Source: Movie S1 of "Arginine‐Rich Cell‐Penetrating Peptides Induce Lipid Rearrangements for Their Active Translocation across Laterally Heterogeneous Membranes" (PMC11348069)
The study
The authors add nona-arginine (R9), a positively charged cell-penetrating peptide, to artificial lipid membranes and ask how it interacts with membranes that contain two coexisting lipid phases. There are no cells; the membranes are freestanding planar bilayers spanning the hexagonal holes of a transmission electron microscopy grid in aqueous buffer.

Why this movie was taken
It shows membranes containing the negatively charged saturated lipid DPPS. They were formed from DOPC/DPPC/DPPS + TR-DHPE (60/30/10 + 0.5 mol%), with cholesterol then added via MβCD. Unlabelled R9 was injected at 50 µM at the beginning of the movie. The greyscale signal is the lipid dye Texas Red-DHPE, which is enriched in the liquid-disordered phase (bright); the liquid-ordered phase, enriched in saturated lipids and cholesterol, is dark. Single-panel inverted fluorescence microscopy at 24 °C, showing several grid holes. Playback is 100x real speed; no clock is printed and the frame interval is not given. Scale bar 100 µm.

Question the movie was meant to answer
Does the arrangement of bright and dark lipid domains change after R9 is added, and if so, how and where?

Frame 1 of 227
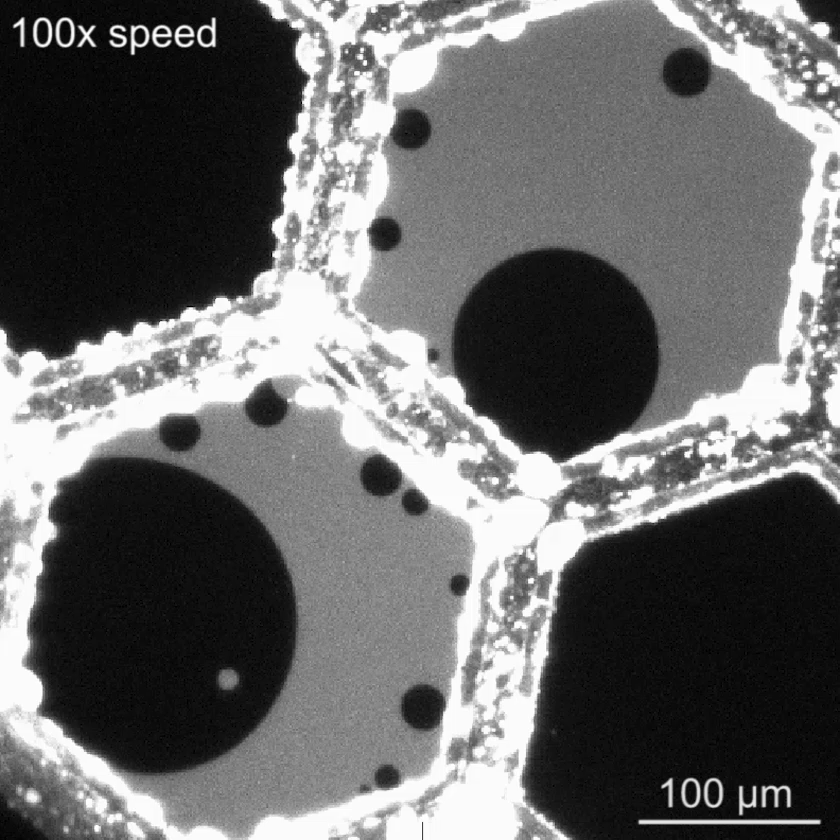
Two freestanding bilayers have each separated into two coexisting fluid phases before R9 has had any visible effect. DOPC, with its kinked unsaturated tails, makes up most of the liquid-disordered phase, which takes up Texas Red-DHPE. Cholesterol packs with the saturated DPPC and DPPS into the liquid-ordered phase, which excludes the dye. DPPS has saturated tails, so its negative charge is probably concentrated in the ordered domains. R9's guanidinium groups can bind such anionic headgroups, so the experiment asks whether the peptide's binding rearranges the phases.

At present line tension, the energy cost of the phase boundary, dominates. Each membrane holds one very large ordered domain, roughly 110 µm across in one hole and over 150 µm in the other, plus smaller ones of about 10–25 µm along the rim. Their smooth, circular free edges fit fluid phases that have coarsened by merging. One round disordered island sits inside the larger ordered domain. Only two membrane intensity levels appear, which suggests the domains are aligned across both leaflets. The very bright, lumpy border is probably dye-rich lipid and residual solvent anchoring the membranes to the grid, and a possible lipid reservoir. The uniformly dark neighbouring holes probably lack a membrane.

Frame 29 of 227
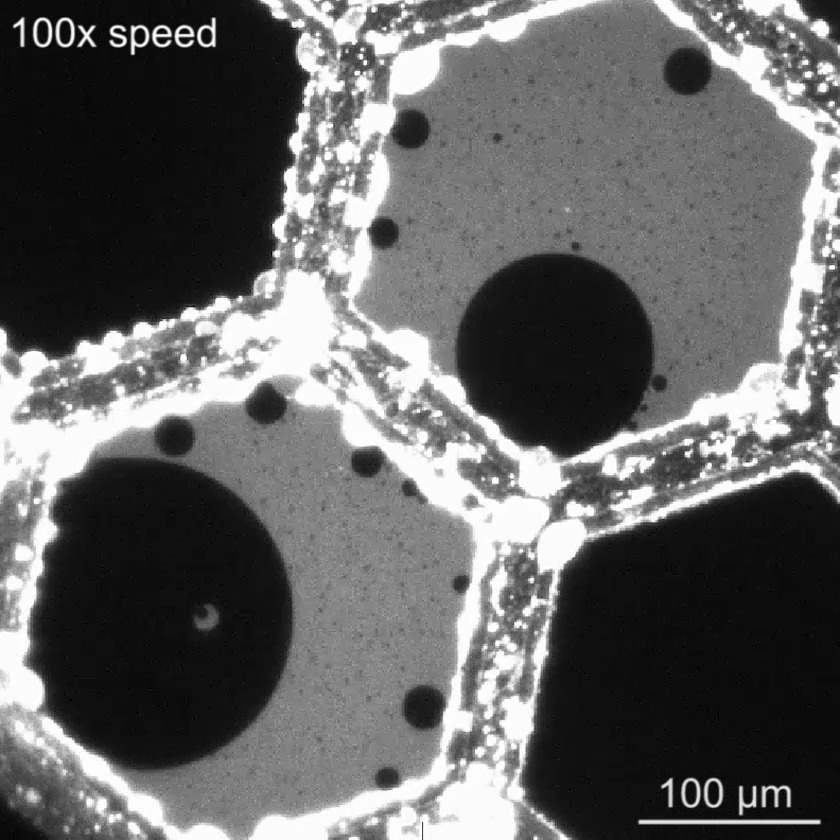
The membranes have reversed their coarsening: ordered phase is now appearing as many small domains instead of collecting in large ones. About midway, bumps roughen the free edge of the upper large domain, and some gather into a small domain that slides along that edge; they may be shed from it or nucleate against it. A few frames later, dye-excluding spots, most only a few µm across, appear throughout the disordered phase of both membranes. A dark domain also forms inside the isolated disordered island, turning it into a crescent. Since ordered phase encloses that island, local nucleation explains this better than fragments drifting in. The crescent dims to about 70% of the surrounding disordered brightness, so its composition is probably changing too.

Meanwhile the upper large domain shrinks from about 115 to 110 µm, and the larger of a pair at the lower membrane's rim from about 23 to 17 µm, though part may be slipping under the border. Coalescence is not abolished: a 7 µm rim domain touches the upper large domain and is gone one frame later, so it probably fused.

R9 binding to DPPS could shift phase composition or lower line tension; the delay fits peptide arrival, but without a control, light damage remains possible. The smallest spots look grey, either because they are unresolved or because they occupy only one leaflet.

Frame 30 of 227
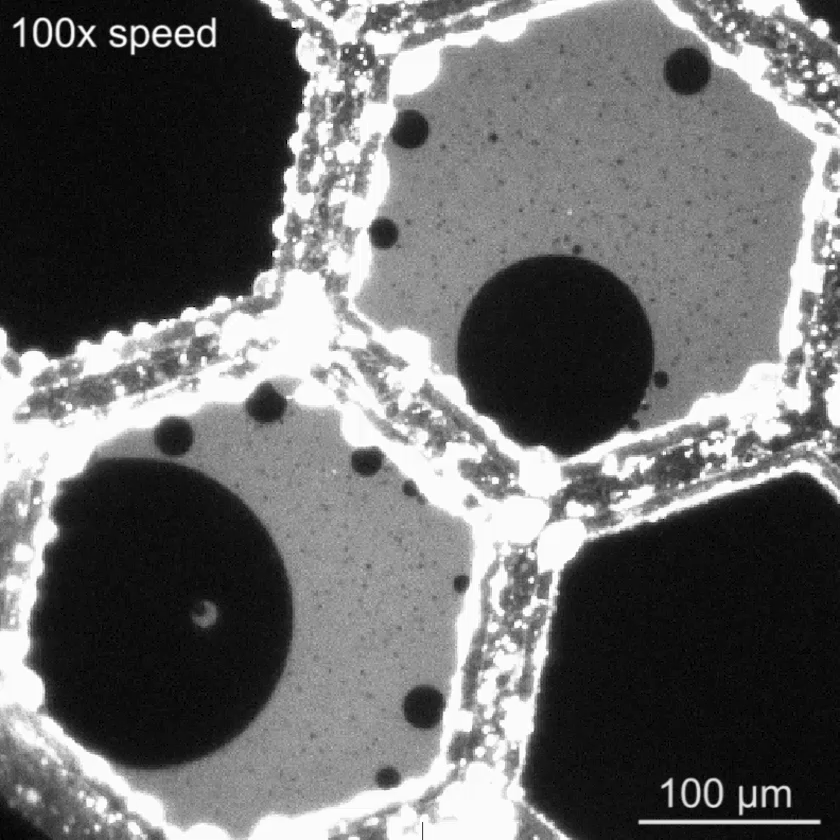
The membranes stay in the newly dispersed state, and the new ordered domains behave as mobile fluid patches. The conspicuous small domain in the upper membrane shifts by only about 2 µm, and the ones beside the large domain move by a similar amount, as expected for domains diffusing or carried by slight flow in a fluid bilayer. Those neighbours sit very close to the large ordered domain, yet none visibly fuses with it. One interval is too short to tell whether something, such as charge repulsion between DPPS-rich domains, is holding them apart.

The large domains keep their size and round edges, so any loss of ordered lipid from them is slow on this timescale. The enclosed disordered island drifts slightly and keeps its dark inclusion, confirming that this is a lasting domain. A few fine spots in the lower membrane look darker, perhaps from continued growth, but the difference is close to frame-to-frame noise.

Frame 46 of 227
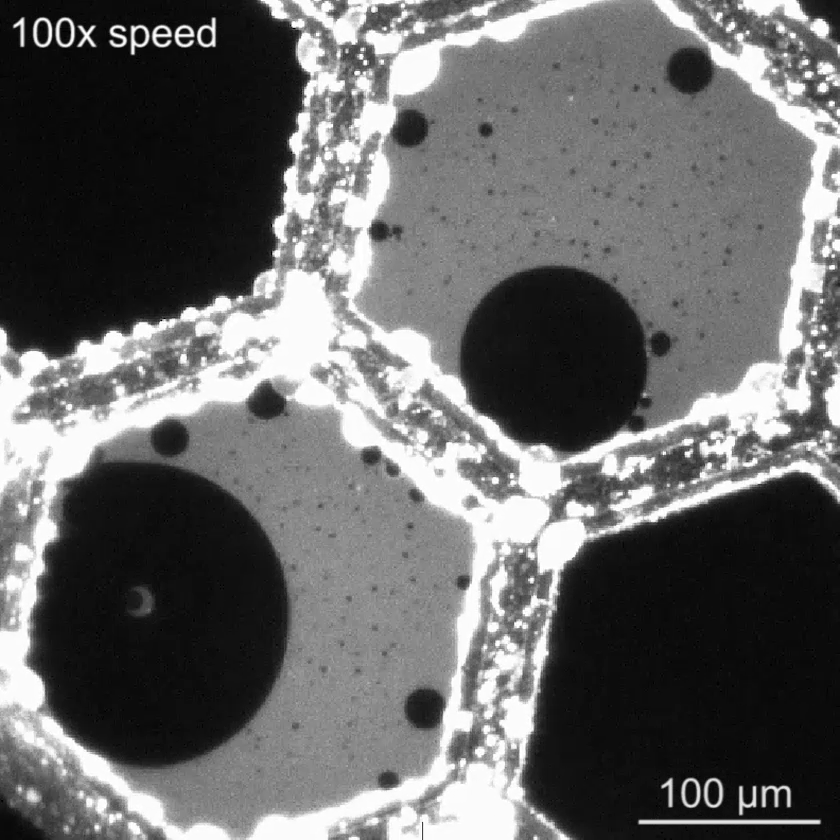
Ordered lipid keeps moving out of the older domains while the newer small ones enlarge, the reverse of ordinary ripening, in which line tension feeds large domains at the expense of small ones. The upper large domain shrinks steadily from about 110 to 104 µm, while the new domain beside it grows from roughly 8 to 13 µm, sliding along its edge without fusing. The fine spots become fewer, darker and more distinct, so they are also coarsening among themselves, by fusion or lipid exchange.

The rim repeats this exchange. An older domain in the upper membrane falls from about 16 to 10 µm while tiny domains collect against its free side; it stays round, which favours dissolving or shedding over slipping under the border. In the lower membrane, one rim domain falls from about 17 to 8 µm beside another growing spot. The newcomers gain far less than the older domains lose, so some lipid probably also enters the disordered phase. R9 bound to DPPS could alter the composition or edge energy of the original domains.

The disordered island drifts steadily about 36 µm through its ordered host, so this phase is still fluid and is probably flowing. Its crescent dims to about half the main disordered brightness although it is wide enough to resolve, so one leaflet may be turning ordered, or the island may be losing dye.

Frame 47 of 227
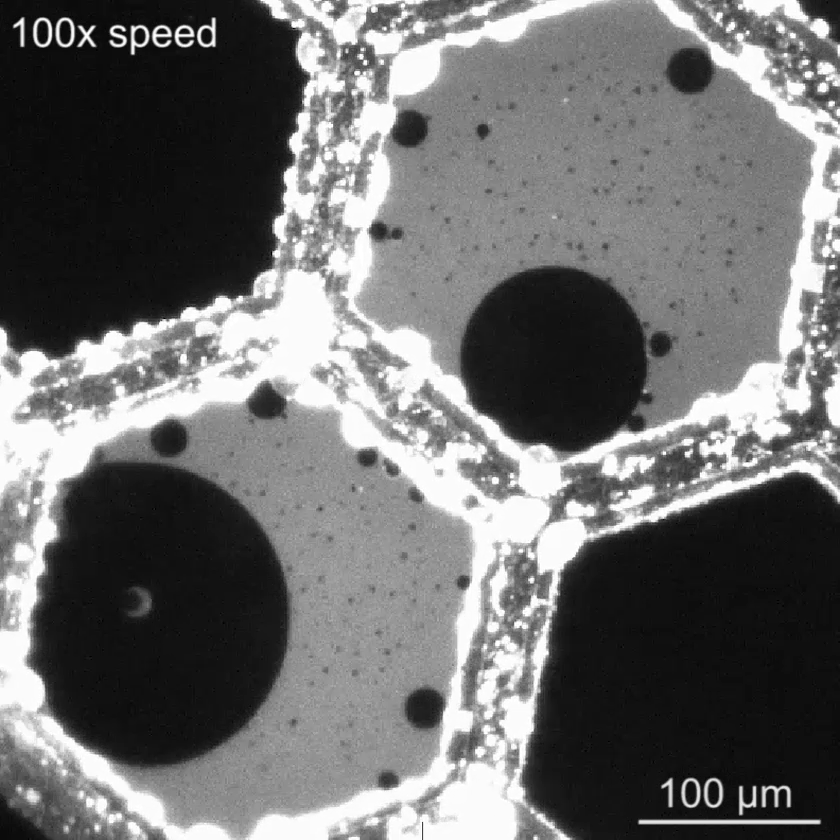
The membranes stay in the dispersed state, and the visible change is mostly motion of ordered domains through the fluid disordered phase. The fine spots shift by a few µm each, in no clear common direction, as expected if they diffuse, while the larger domains hardly move. The conspicuous small domain in the upper membrane shifts about 1–2 µm. One of the closely spaced rim domains in the lower membrane moves roughly 2–3 µm, slightly widening the gap to its neighbour.

At the upper membrane's rim, two tiny domains beside a larger one now look like a single spot. This may be fusion, although they were barely resolved; if so, line tension can still merge small domains, and any repulsion between them is not absolute.

The two large domains keep their size and round edges, so the loss of ordered lipid is too slow to detect in one interval. The enclosed disordered crescent drifts only about 1 µm and persists.

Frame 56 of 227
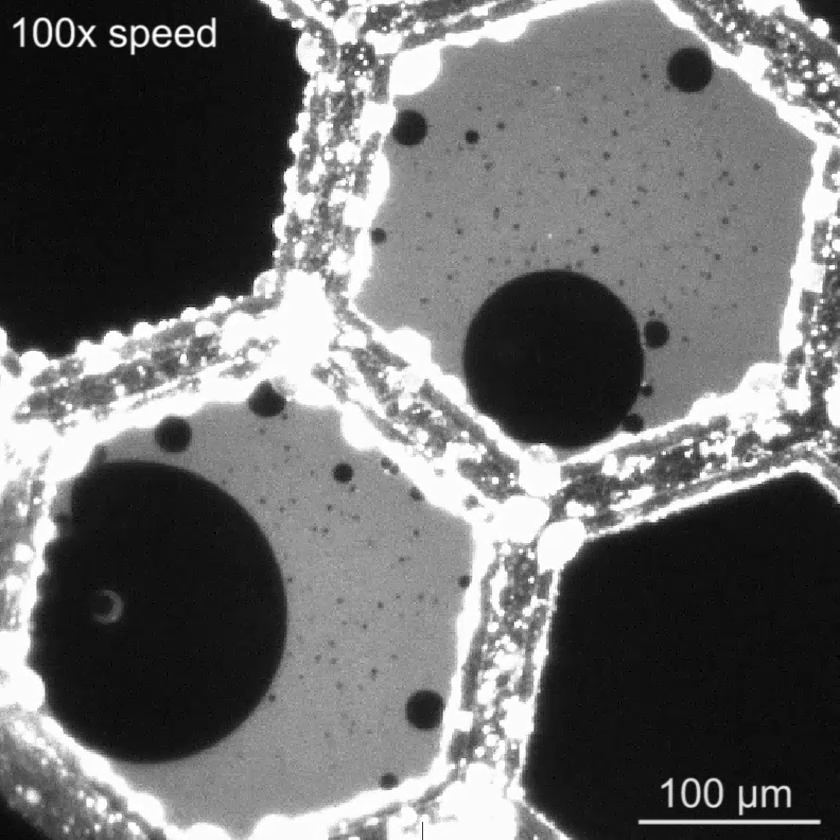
The lower membrane's large ordered domain is now losing contact with the rim. A wedge of disordered phase opens along its upper outer edge early to midway through the interval and widens, with small ordered patches in or beside the gap. These may be fragments left behind or shed, which would move ordered lipid into smaller domains, but local nucleation would look similar. Perhaps R9 binding makes contact with the border less favourable.

The upper large domain keeps shrinking, from about 104 to 100 µm. Its neighbour slides about 6 µm along its edge and grows from about 13 to 15 µm, still unfused. In the lower membrane, a rim domain travels about 16 µm inward, and the enclosed disordered island drifts a similar distance while its crescent thins and dims around a growing inclusion. Such steady motions suggest slow membrane flow as well as diffusion.

At the upper rim, the older of a close pair dwindles frame by frame from about 9 µm to nothing, while the newer one beside it, about 6–7 µm, moves into its place. Gradual shrinkage to the end fits dissolution better than fusion, and the survivor holds less ordered phase than was lost.

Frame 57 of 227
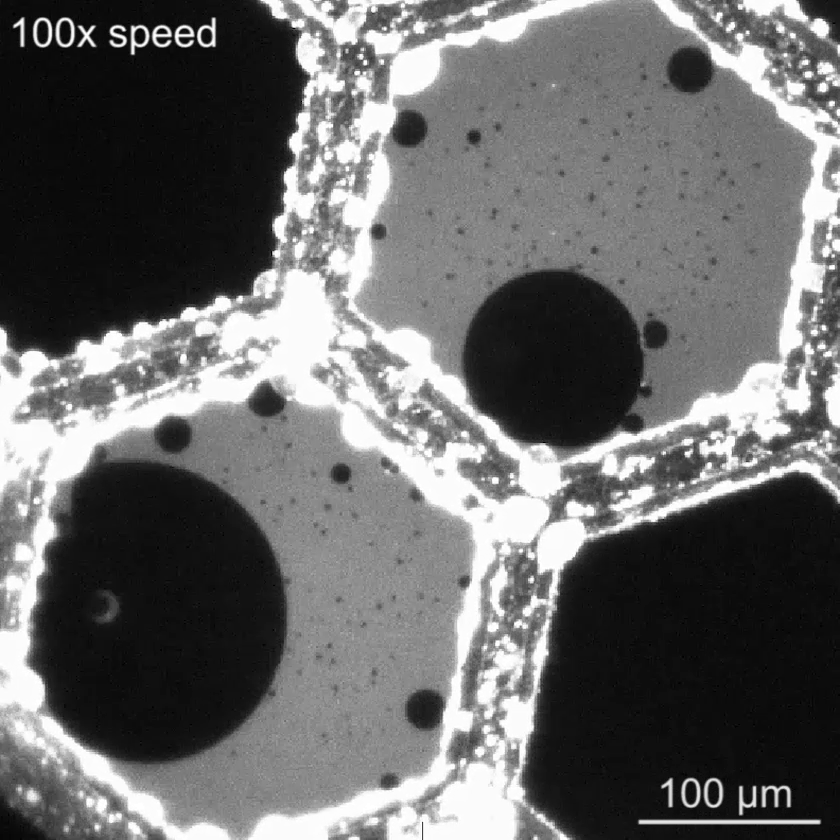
The membranes hold their dispersed state, and the only clear change is small-scale motion of ordered domains. Most fine spots in the lower membrane shift by about 1–2 µm, and the conspicuous small domain there moves together with the tiny one beside it. That shared step suggests slow local flow of the disordered phase, on top of diffusion. The enclosed disordered crescent also continues about 2 µm toward the rim.

At the lower large domain's free edge, one tiny ordered domain slides about 2 µm along the boundary and another now seems to touch it, but both remain distinguishable. The upper large domain and its closest neighbour likewise stay separate. Fusion is therefore not immediate on close approach; charge repulsion is one possible reason, slow drainage of the disordered lipid between domains another.

The large domains keep their size, and the disordered wedge at the lower rim persists without clear widening, so ordered-lipid loss remains too slow to resolve here.

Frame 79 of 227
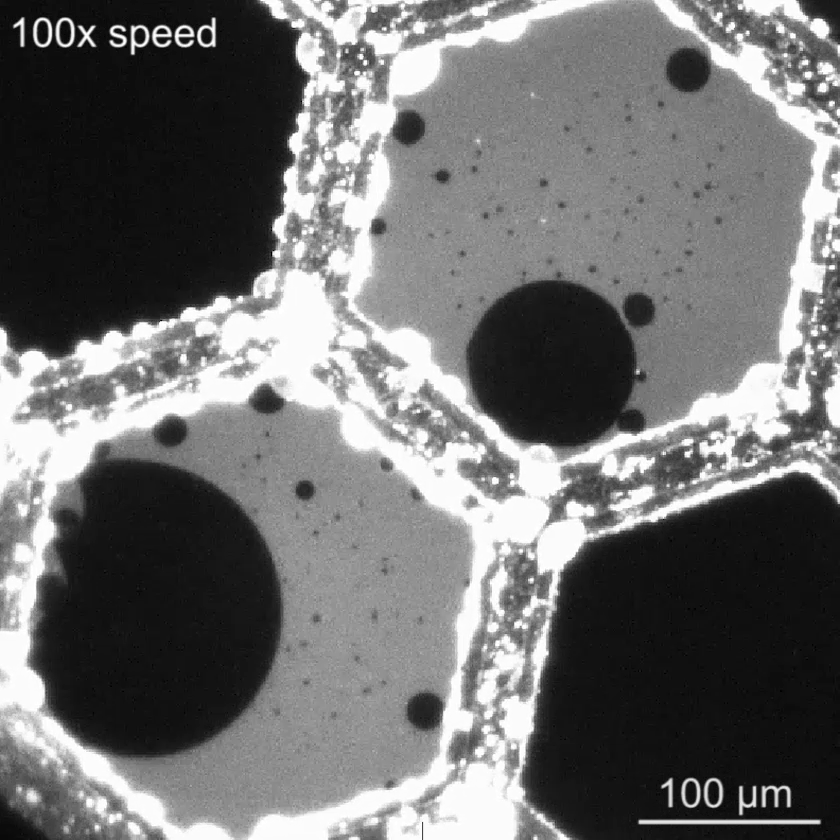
Ordered phase is now being lost overall as well as moved between domains. The upper membrane's large domain shrinks steadily from about 100 to 93 µm, giving up roughly 1,100 µm². Its larger neighbour grows from about 15 to 19 µm, gaining only about a tenth of that, a second neighbour at the rim gains less, and a third, tiny one shrinks; fine spots become fewer. Saturated lipid or cholesterol is therefore probably also entering the disordered phase or the border reservoir. R9 binding to DPPS could drive this, but light damage remains possible.

In the lower membrane, the enclosed disordered island drifts to the rim and, about two-thirds through, is no longer separate. Its thin crescent opens into the disordered phase there, leaving its inclusion against the rim. The peripheral gap then widens around ordered patches, and the large domain recedes slightly.

The growing neighbour slides about 17 µm along the large domain's edge without fusing, strengthening the case for a fusion barrier between these two. Late on, the large domain's free edge also gains a blunt corner on its opposite side. Isolated small domains travel 20–30 µm in consistent directions, supporting membrane flow rather than diffusion alone.

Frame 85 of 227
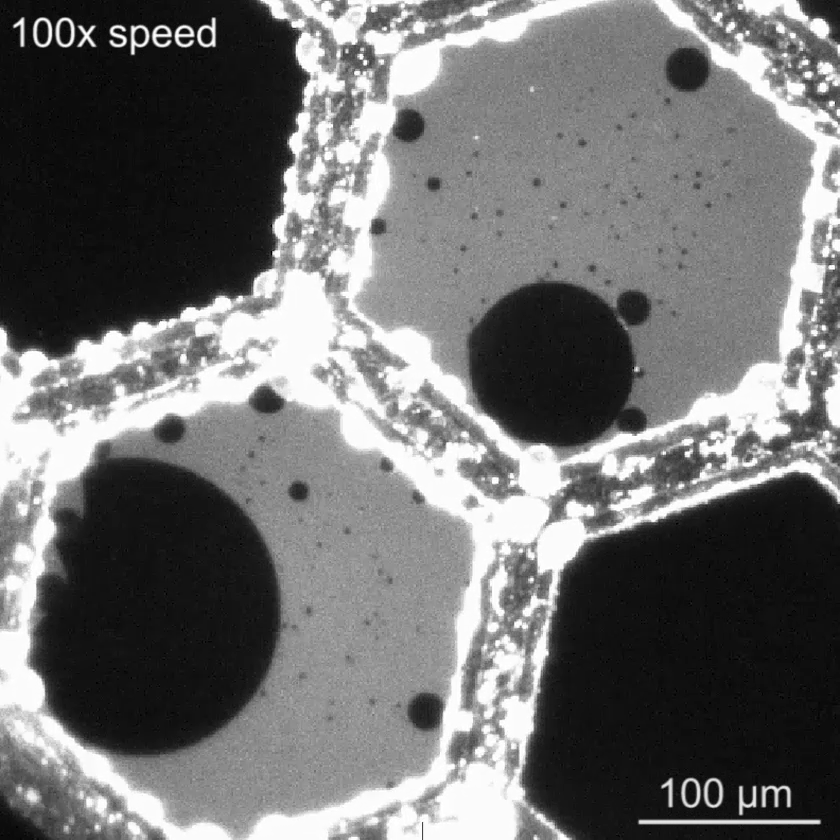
The membranes go on losing ordered phase slowly, with no new burst of domain formation. The upper large domain shrinks from about 93 to 91 µm, while its larger neighbour follows the retreating edge by about 3 µm, barely grows and still does not fuse. The tiny edge domain attached to a bright lipid particle shrinks to about 3 µm instead, so lying beside the large domain does not guarantee growth.

The clearest change is in edge shape. In the lower membrane the disordered gap at the rim opens a little further, leaving the ordered phase with a straight, cornered edge and a ragged fringe, probably pinned by border lipid or made of several unfused patches. The upper domain's corner, however, lies on its free edge and slides several µm along it, so border pinning cannot explain that one. Line tension should round off a lone corner in a fluid edge; a lasting, moving one suggests a junction where a third region, perhaps ordered phase of different composition, meets the other two.

In the lower membrane, fine domains near the large one move roughly 5–14 µm up along and toward its edge, while a close pair farther out moves the opposite way without merging. These opposing paths fit slow circulation better than uniform drift.

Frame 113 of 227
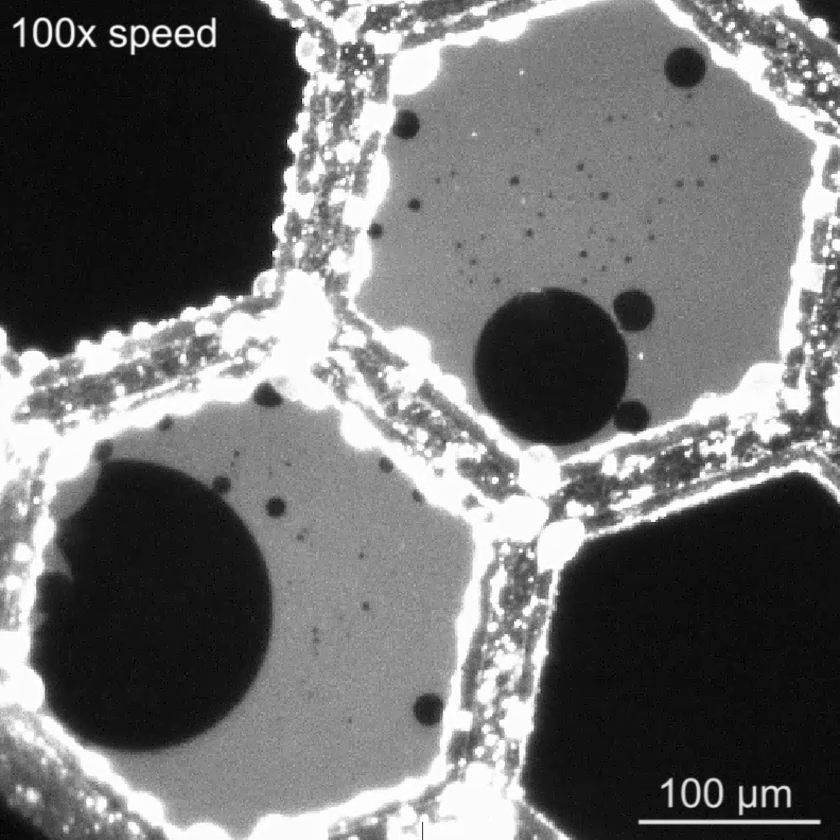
Ordered lipid is probably now passing over short distances, from the shrinking large domains into some of the small domains beside them. The upper large domain falls from about 91 to 86 µm, while its two close neighbours grow, from roughly 20 to 23 µm and 14 to 18 µm, without fusing; together they gain about a third of what it loses. The tiny particle-bound domain between them disappears early, so transfer does not favour every neighbour. In the lower membrane, a tiny domain at the large one's edge enlarges to about 9 µm as it slides along the boundary. Ordered domains farther away do not gain: a large one at the lower membrane's rim shrinks from about 20 to 17 µm, and fine spots thin out.

In the lower peripheral gap, a rounded ordered patch dwindles over several frames and vanishes about midway, while the large domain's ragged corner lets go of the rim. A smoothly rounded bay remains, so line tension still acts, but this looks more like dissolution and release than fusion.

The upper domain's corner keeps travelling along the free edge, about 50 µm in all, from the side near the rim to the inner-facing side. The edge behind it becomes round, and about two-thirds through a thin dye-rich seam appears at the corner, with slightly grey ordered phase beneath it. This strengthens the idea of a distinct third region there.

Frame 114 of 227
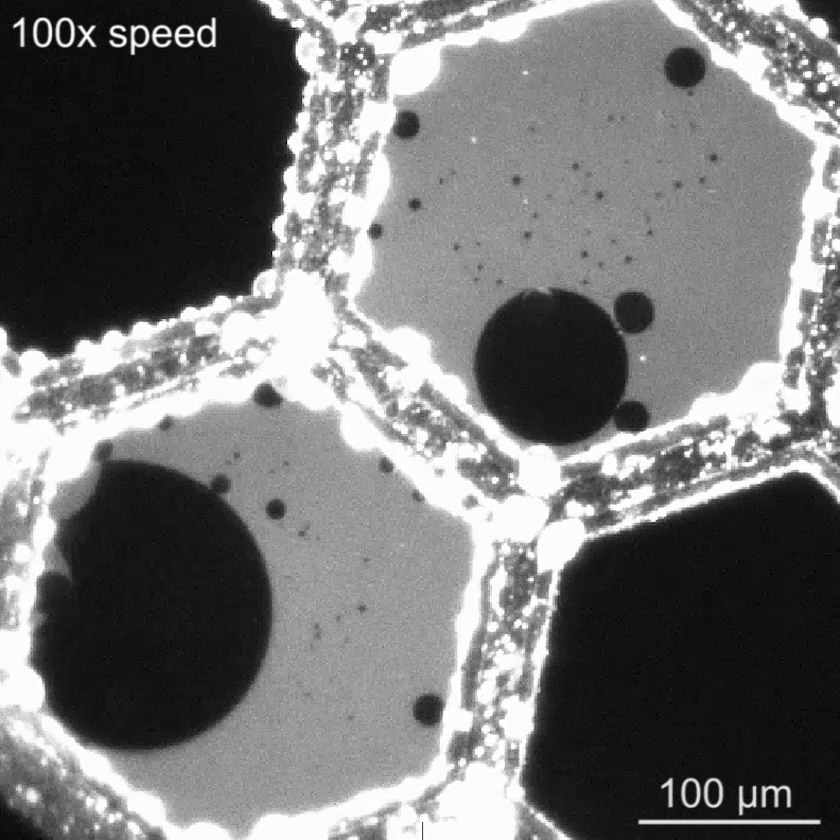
The membranes keep their arrangement over this interval, and the visible change is mainly motion of small ordered domains in the disordered fluid. In the upper membrane, several central domains shift about 2–3 µm in the same direction, while a few nearer the large domain move a similar distance the opposite way. This locally shared motion fits slow circulation. In the lower membrane, two neighbouring fine domains step roughly 2–3 µm in different directions, more like diffusion.

The ordered domains touching or nearly touching the large ones barely move and still do not fuse. The transfer of lipid I inferred from large to neighbouring domains cannot be tested here, since no diameter changes measurably.

Small patches that take up the dye look clearer at the upper large domain's inner-facing edge. They may be trapped disordered phase or lipid stuck to the membrane, and one interval cannot show whether the boundary is breaking up there.

